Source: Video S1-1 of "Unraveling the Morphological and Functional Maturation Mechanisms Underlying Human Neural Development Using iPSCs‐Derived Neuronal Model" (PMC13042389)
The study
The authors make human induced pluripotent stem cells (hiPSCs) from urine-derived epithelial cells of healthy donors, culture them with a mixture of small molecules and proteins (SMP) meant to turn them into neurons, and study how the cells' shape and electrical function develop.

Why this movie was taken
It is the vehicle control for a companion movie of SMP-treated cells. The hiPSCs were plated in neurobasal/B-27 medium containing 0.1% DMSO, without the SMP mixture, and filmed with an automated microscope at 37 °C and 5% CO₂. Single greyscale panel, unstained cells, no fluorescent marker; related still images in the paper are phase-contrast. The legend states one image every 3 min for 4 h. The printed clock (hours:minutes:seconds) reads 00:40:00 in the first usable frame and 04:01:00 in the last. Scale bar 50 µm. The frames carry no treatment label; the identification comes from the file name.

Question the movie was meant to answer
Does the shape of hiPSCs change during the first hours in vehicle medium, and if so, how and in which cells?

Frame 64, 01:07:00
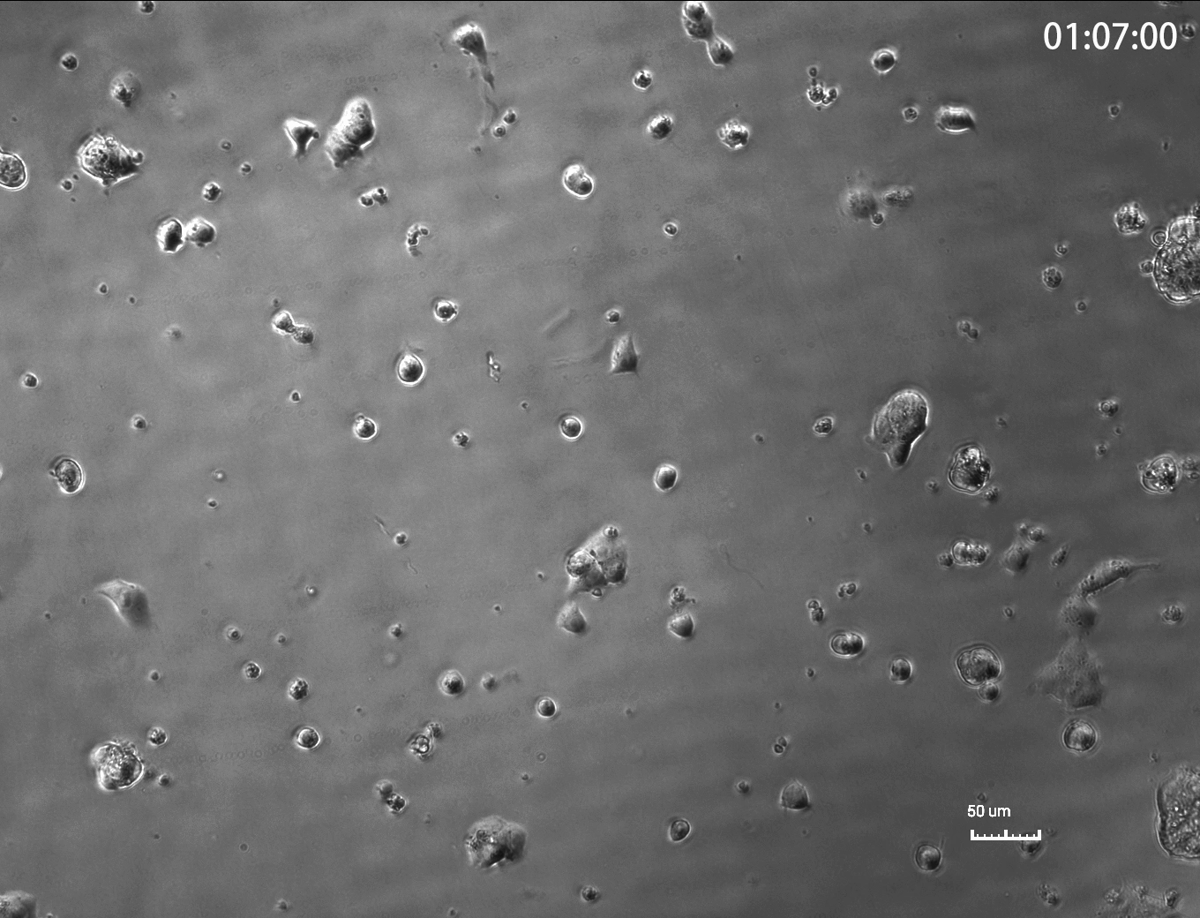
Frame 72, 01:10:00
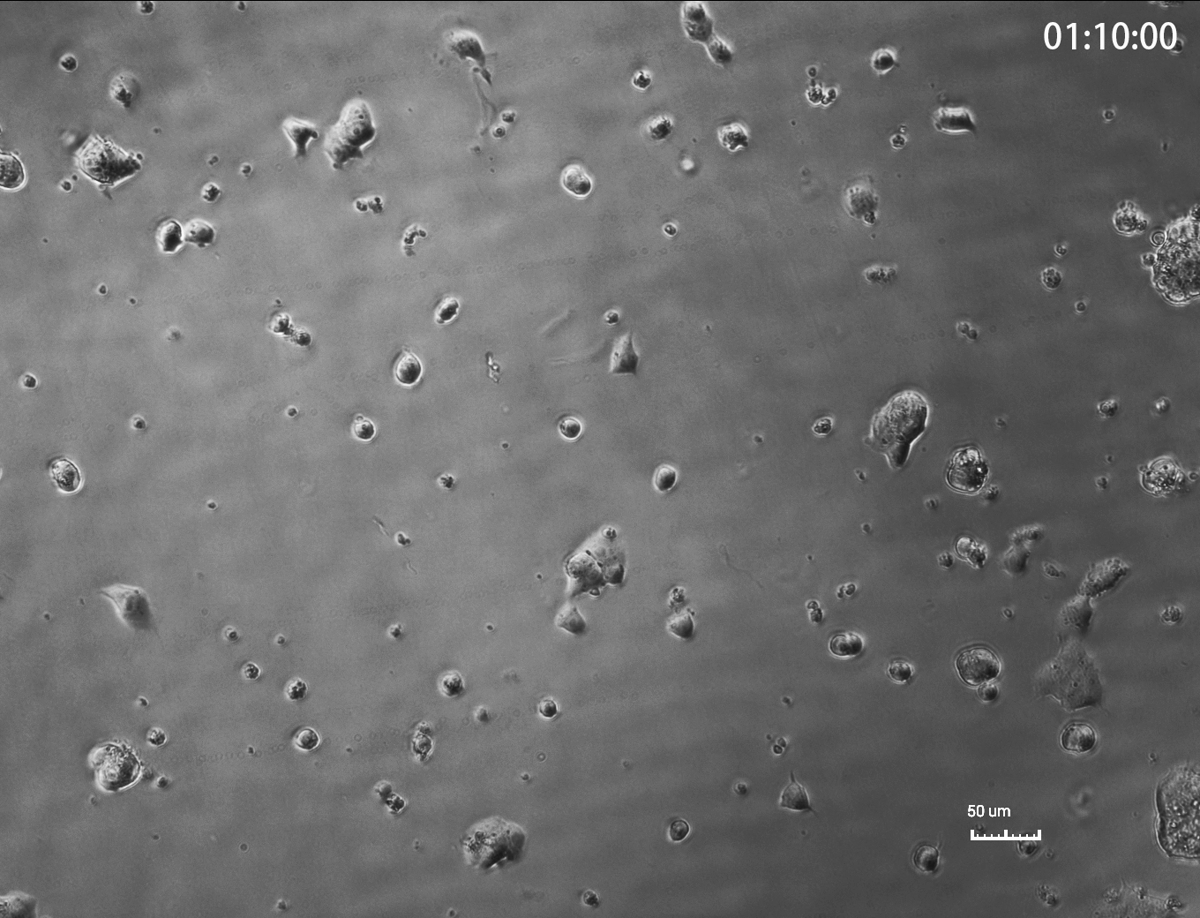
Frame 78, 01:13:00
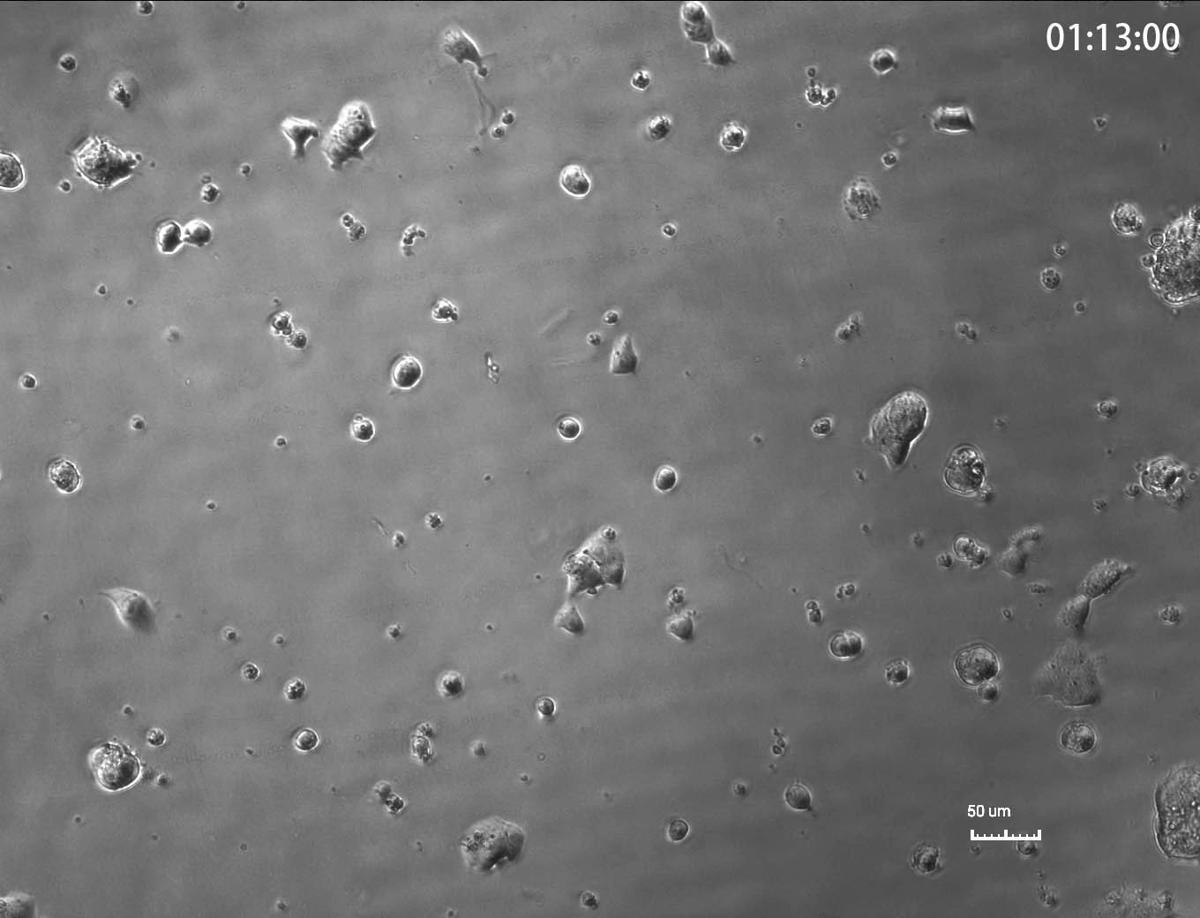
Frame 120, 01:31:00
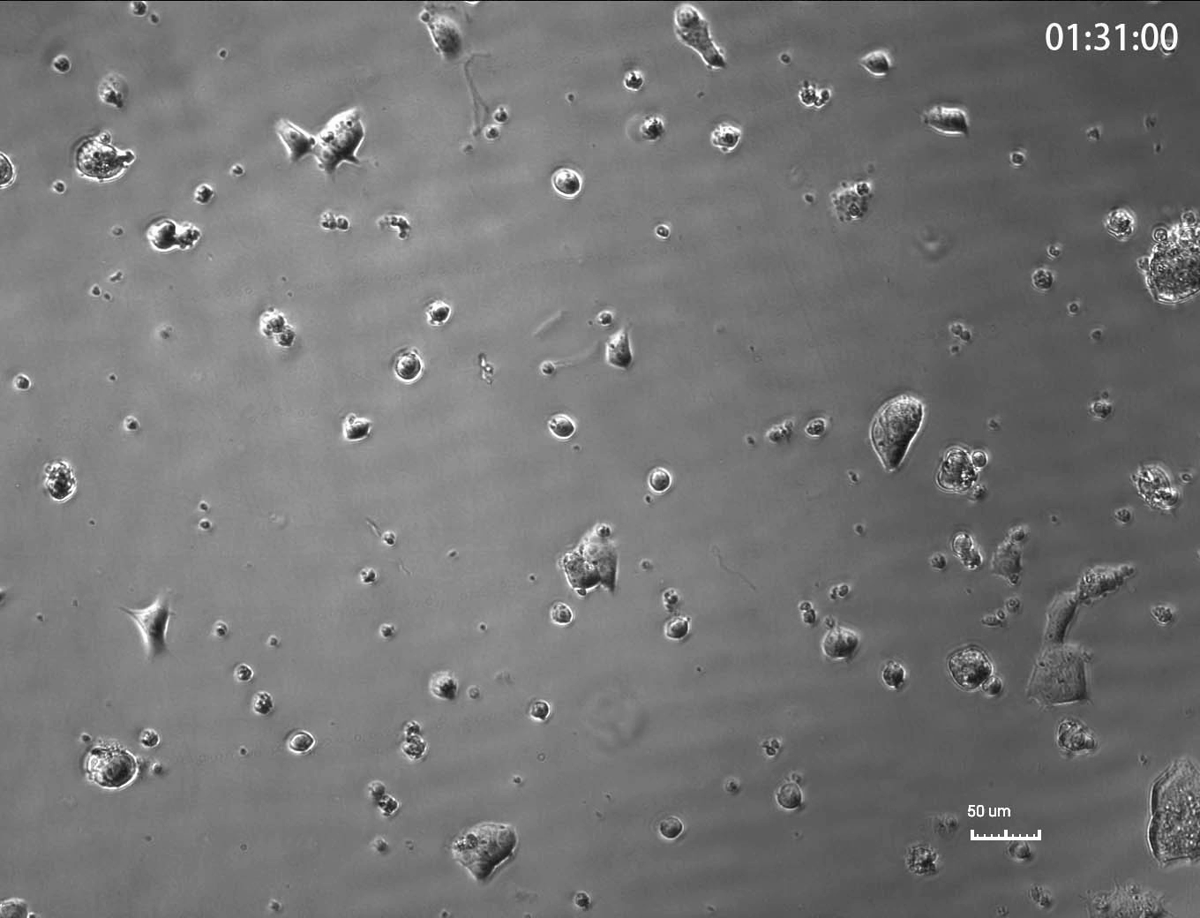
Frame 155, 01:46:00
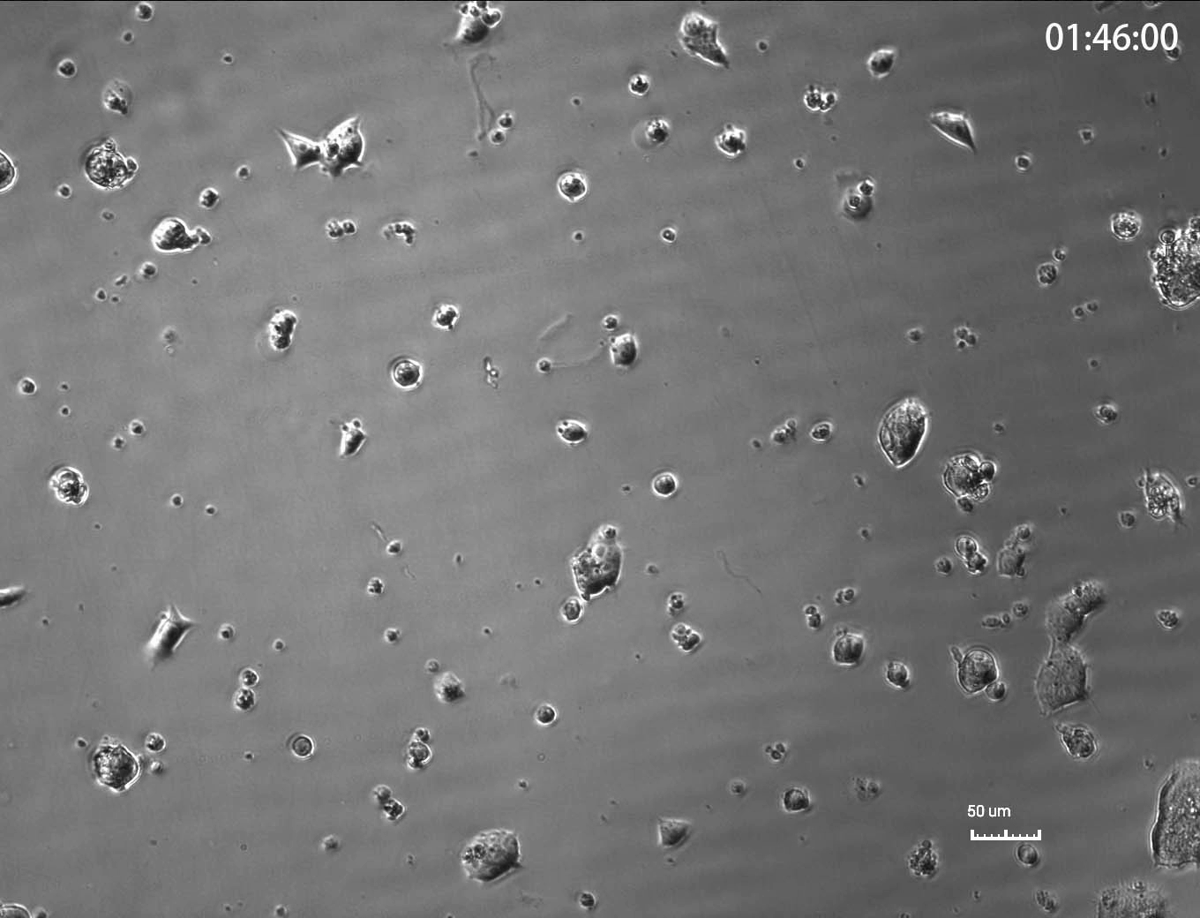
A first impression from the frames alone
One cell of a touching pair becomes granular, dwindles and disappears into its partner: candidate engulfment (entosis or efferocytosis). Seen: two separate bodies at 00:40 touch and form a neck by about 01:07. The right-hand one turns granular by about 01:31, shrinks to a knobbly tail by 01:46, and by 01:58 only one rounded body with coarse internal texture remains. No similar body is seen drifting away in the sampled frames. From 03:19 a lobe reappears on the opposite lower side and is mostly gone again by 04:01. Notes do not describe this sequence. Established: poorly anchored epithelial cells can invade neighbours by actomyosin-dependent entosis, and non-professional phagocytes can clear dying neighbours. Inference: the partner was taken in, and the later lobe may be a bleb or partial release. Rolling underneath, fragmentation or simple compaction are the alternatives.

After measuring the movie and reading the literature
Two stem cells merge outlines; engulfment not shown
In one pair of stem cells in the untreated control movie, the two cells draw together into one round body for most of an hour and a lobe later shows at its edge; whether one cell swallowed the other or they simply pressed together cannot be told from this film.

What cannot be tested comes first: this is one pair, unlabelled, in one focal plane, at 3-min intervals. Whether one cell went inside the other, and whether the partner was dying, cannot be read from it.

The cells are dissociated hiPSCs settling without the SMP mixture and so without its ROCK inhibitor Y27632. Blebbing, partial attachment and clumping are expected: hESC filmed for the same four hours mostly bleb early, and 29% later show apoptotic blebbing.

What is seen. Two cells touch. The right one is knobbly by 01:31, a beaded tail by 01:43-01:55, and by about 02:00-02:07 one round coarse body remains. The joint outline goes from aspect ratio 0.46 to 0.98. The movie is 68 exposures, each held about seven frames, and the change is far above frame noise. The note needs three corrections: knobs and stalks appear repeatedly from 02:10; the body elongates from 02:49, before the lobe at 03:16-03:19; and a granular body, a third of the partner's area, leaves from beneath the pair at 01:37.

What it may mean. The single body covers 1.4-1.6 times the larger cell and returns to the two-cell sum by 02:49-02:58. That suggests the partner's material stayed, but a lone cell's area varied by a similar fraction, so this is weak. The later lobe is separable in 10 of 13 exposures and lies at different points of the lower rim, as a second body might, though successive blebs are possible.

A second pair in the field switches between one- and two-body scores 12 times in 54 exposures, with an area ratio of 0.87 similar to the focal pair. Loss of a waist is thus not proof of internalisation. Against my reading, its single-outline phases are brief, whereas the focal pair never scores two bodies again after 01:40.

I put compaction of a blebbing doublet at about 50%, efferocytosis with partial release at about 22%, fragmentation at about 12%, and entosis at about 8%; described inner cells enter round and full-sized, unlike this one.

In three sampled regions of the SMP movie no doublet rounded up, but that control is confounded by spreading and ROCK inhibition.

The passages and figures examined in the source do not report the event. Blebbing and aggregation of dissociated pluripotent cells are known, as is uptake of dying neighbours in mouse blastocysts. What remains is a weak lead; two-colour mixing with z-stacks would decide it.

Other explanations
1. Efferocytosis of a dying sibling, with incomplete uptake or release: about 22%. For: knobbly shrinking partner drawn in over about 30 min, coarse contents, sustained single outline, ring-shaped inclusion at 03:40-03:43. Against: no engulfing rim followed, no death marker, area roughly kept, lobe re-emerges.
2. Entosis with exit: about 8%. For: loose cells without ROCK inhibitor; exit in 4 of 13 tumour-cell cases. Against: described inner cells start round and full-sized in an obvious vacuole, unlike this knobbly tail.
3. Death and fragmentation with loss of pieces, and spreading of the survivor: about 12%. For: granular body leaving from below at 01:37. Against: only a third of the partner's area, and the tail persists after it left; area roughly kept, within the noise stated.
4. Lobe and knobs are blebs of one cell: about 5% as the whole story. Published hESC blebs retract in about 22 or 64 s on average; 3-min sampling cannot exclude a succession of blebs. One nearby body (x 840, y 640) also shows changing knobs for over an hour.
5. Fusion: about 2%; no marker.
6. Imaging artefact: about 1%; most nearby objects keep their look through the event.

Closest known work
Nearest: PMC6414319 (opened): hESC filmed for 240 min after plating, with similar results in an iPSC line; most bleb first, 29% in total later show apoptotic blebbing. Same: cell class, time window, knobbly change. Differs: single cells, no pair merging. What is left as new: only an unproved engulfment in 1 pair.
PMC4585647 (opened in part): dissociated hPSC move to and aggregate with neighbours. Differs: longer scale, no cell-in-cell.
PMC8085119 (passages): mouse blastocyst cells engulf over 20% of apoptotic neighbours. Differs: embryo, labelled.
PMC5101832 (passages): mouse ESC enter MSC by entosis; ROCK perturbation effects there are not simple (Y-27632 raised entotic capability, Rock knockdown in ESC lowered it). Differs: two cell types.
PMC5624876 (passages): entosis stages and exit in tumour lines. Differs: clear vacuole, hours-long.
PMC8885815 (passages): reversible ROCK-dependent entrapment between two other human lines.
No report of homotypic hiPSC engulfment on replating turned up in a limited search.

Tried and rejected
Watershed splitting fails after about 01:19-01:22, so the shrinking partner's own area was not measured. Low-threshold masks joined a third cell and debris; repeated with exclusion. Core/lobe decomposition also picks halo slivers and the third cell; only lobes confirmed by eye are used. Two-body counting is coarse: it misses waists in the comparison pair and the late lobe in the focal pair. Single-cell area controls: 1 of 4 usable. The whole partner leaving as the drifting granular body rejected on size and persistence of the tail. My first claim that the comparison pair settles the matter was withdrawn, because its merged phases are much shorter. SMP movie not used as a true negative.

